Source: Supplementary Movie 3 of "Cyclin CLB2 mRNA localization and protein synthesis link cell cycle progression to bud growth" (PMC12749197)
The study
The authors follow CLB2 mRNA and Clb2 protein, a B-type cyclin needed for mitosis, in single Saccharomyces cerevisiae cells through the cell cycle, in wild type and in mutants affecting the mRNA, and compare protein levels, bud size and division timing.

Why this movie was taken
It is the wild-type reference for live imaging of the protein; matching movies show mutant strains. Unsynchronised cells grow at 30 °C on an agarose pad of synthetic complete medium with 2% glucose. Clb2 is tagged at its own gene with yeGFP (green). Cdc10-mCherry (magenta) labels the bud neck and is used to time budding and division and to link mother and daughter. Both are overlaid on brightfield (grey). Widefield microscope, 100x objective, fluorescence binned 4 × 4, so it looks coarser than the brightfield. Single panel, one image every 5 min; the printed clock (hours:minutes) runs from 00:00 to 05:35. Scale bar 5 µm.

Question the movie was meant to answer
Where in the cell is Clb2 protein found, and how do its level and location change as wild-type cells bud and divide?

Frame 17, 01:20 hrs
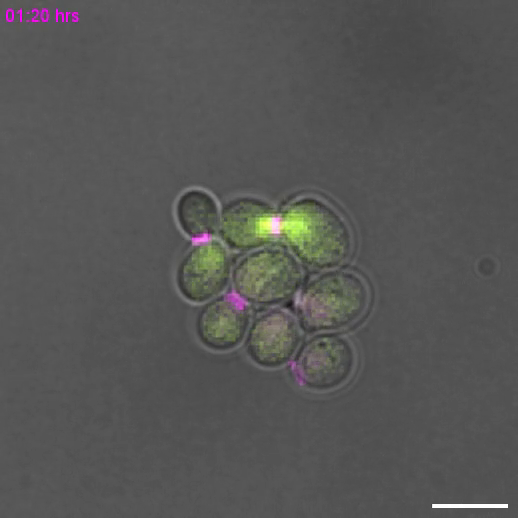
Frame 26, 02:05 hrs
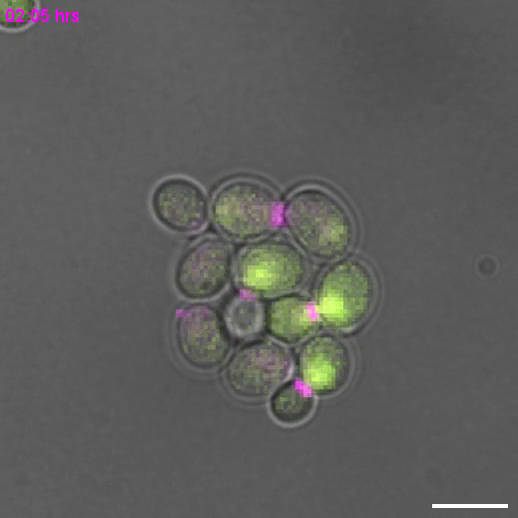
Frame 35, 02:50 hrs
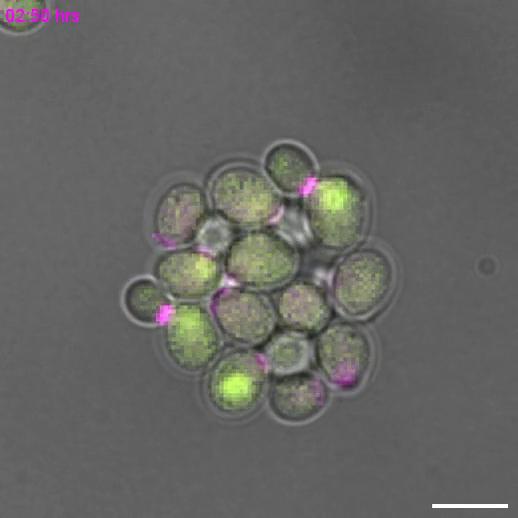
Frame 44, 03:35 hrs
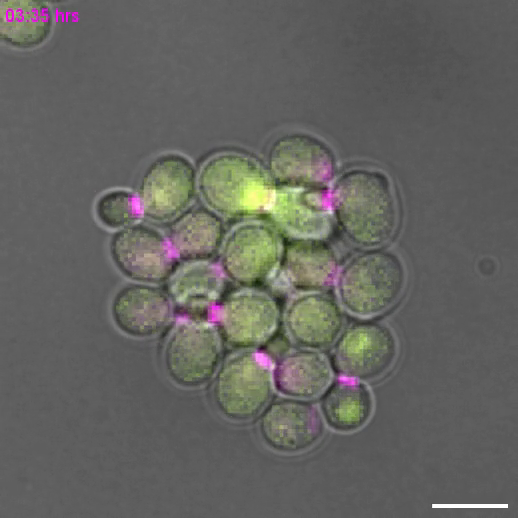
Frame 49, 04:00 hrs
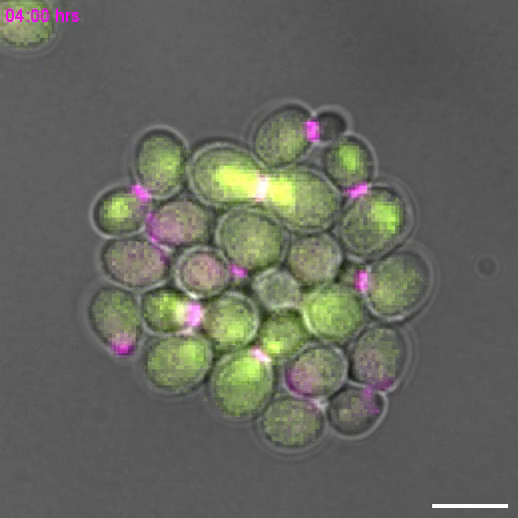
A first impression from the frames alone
Mitotic delay recurs in one lineage, lengthens in the next generation, and falls on the daughter while its mother recovers. Seen: the first mother's second visible mitosis is already slow, with Clb2 near or across the neck from about 01:05 to 01:50 and lost by 02:05. The daughter from that division becomes the cell delayed from about 03:00 to 05:05, while the mother rebuds and loses Clb2 by 03:10. Inference: the daughter may have inherited a lesion, such as a broken or missegregated chromosome or a faulty spindle pole. A broken chromosome would predict a long damage arrest ending abruptly by repair or checkpoint adaptation. Chance, light damage or a crowding effect are alternatives. This is one lineage.

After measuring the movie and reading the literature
Slow-dividing yeast mother bears an even slower daughter
In one wild-type yeast family, a mother cell held its mitotic cyclin about twice as long as usual and her daughter then held it about five times as long, while the mother returned at once to normal timing; whether the daughter inherited the problem is not known.

Untested first: no marker for DNA, damage or the spindle exists here, and there is no second wild-type movie. Cause and inheritance therefore cannot be settled.

What is seen. Clb2 normally rises in a budded cell's nucleus and is destroyed as the nuclei part. Of 18 complete Clb2-high periods scored by hand, 16 last 15-50 min, median 25. The other two belong to a mother and her own daughter. The mother stays high 60-65 min (frames 13/14-25); the daughter, in her next cycle, 135 min (frames 36-62). A separate tracker agrees. The mother's next two periods take 25 and 20 min. The first reader's account of events is right.

Both slow divisions look alike. Clb2 sits in the mother half, then on both sides of the neck for about 45 and 75 min, then at opposite poles in similar amounts, and falls within one to three frames. The daughter pair keeps growing and starts a new neck. The delay is thus reversible. Display saturation at the neck hides whether the nucleus threads it.

What it means. A checkpoint-type delay in the daughter is likely, but inferred. Inheritance is open: 1 of 1 slow mother period was followed by a slow daughter and 0 of 3 normal ones, yet chance alone gives this adjacency about one time in 17, before allowing for its selection. The mother's own outlier is marginal, she recovered, and one neighbour's last period was at least 65 min by the same threshold in late haze. A chromosome broken at division arrested both daughters in published work (PMC3280967), and an irreparable break holds cells for 12-15 h (PMC11630823); neither fits well. Light is a live rival, since the authors saw slow growth with faster green imaging, as is crowding, since the daughter's bud grew wedged out of focus until frame 46, although three other wedged buds went with 20-30 min.

In print. Fig. 5a shows this movie near frame 25; population traces in Fig. 5b and Supplementary Fig. 7a reach about 110 min. I found no mention of this lineage. Reversible long cycles that persist in lineages and fall unequally on sisters are known in telomerase-negative yeast (PMC4503340). No clear equivalent was resolved in three mutant movies, a weak negative.

Verdict. Observation confirmed in one lineage; inherited lesion undecided. What remains new is a single wild-type example of a known kind.

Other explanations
These overlap and need not sum to 100%.
1. Two unrelated delays, adjacent by chance: 40%. For: n = 1, 6-12% coincidence before selection, censored long period in A and unresolved late long tracks. Against: D1 is extreme.
2. Light damage as the origin, with or without inheritance: 35%. For: the authors saw slow growth with green imaging every minute; light harm to yeast follows cumulative dose. Against: this movie used 5 min and 10% lamp, and M third, G second and U, late under the same light, took 15-35 min. No dose comparison is possible here.
3. Crowding or a trapped bud: 20%. For: B1 grew wedged and out of focus to f46, and D0's longish second period also had an out-of-plane bud. Against: wedged buds of C (f23-28), A (f25-29) and G (f32-35) went with 20-30 min; D1 stayed high 80 min after B1 came into focus.
4. Spindle pole or spindle-attachment fault: 15%. Gives prolonged Clb2 too; no marker to test it.
5. Imaging or tracking artefact: under 3%. Two methods agree and neighbours in the same frames cycle normally. Saturation affects level and the neck gap, not the large duration difference.

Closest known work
Nearest: PMC4503340 (Xu 2015; opened, passages). Single-lineage tracking with Cdc10-mCherry; telomerase-negative 'type B' lineages show reversible long cycles that often persist in lineages and are inherited asymmetrically, attributed to accidental telomere damage. Same: successive reversible long cycles, unequal between sisters. Differs: telomerase-negative background, no Clb2 readout. Left as new: only one wild-type example with Clb2 level and position, cause unknown.
PMC3280967 (2012; opened, passages): induced nondisjunction of chromosome XII breaks it at division and both daughters arrest in the next G2 (Rad9-dependent). Same: bad mitosis then next-cycle arrest. Differs: induced, and both cells arrest; here M recovered.
PMC11630823 (2024; abstract only): an irreparable break arrests for 12-15 h before adaptation, far longer than D1.
PMC7718758 (2020; opened, passages): cumulative light dose and yeast growth; supports the light rival.
PMC12749197: source paper.

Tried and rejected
An automatic neck tracker returned no output, so neck dwell was not compared across movies. The blob tracker merges neighbours in late crowded areas; its late long tracks in main and she3 were reported but not counted either way. Peak Clb2 was rejected as a measure (saturation). The dark neck gap was rejected as evidence for two nuclei (saturation). Searches for wild-type pedigrees of spontaneous mitotic delay and for nuclear movement in arrest returned nothing nearer.

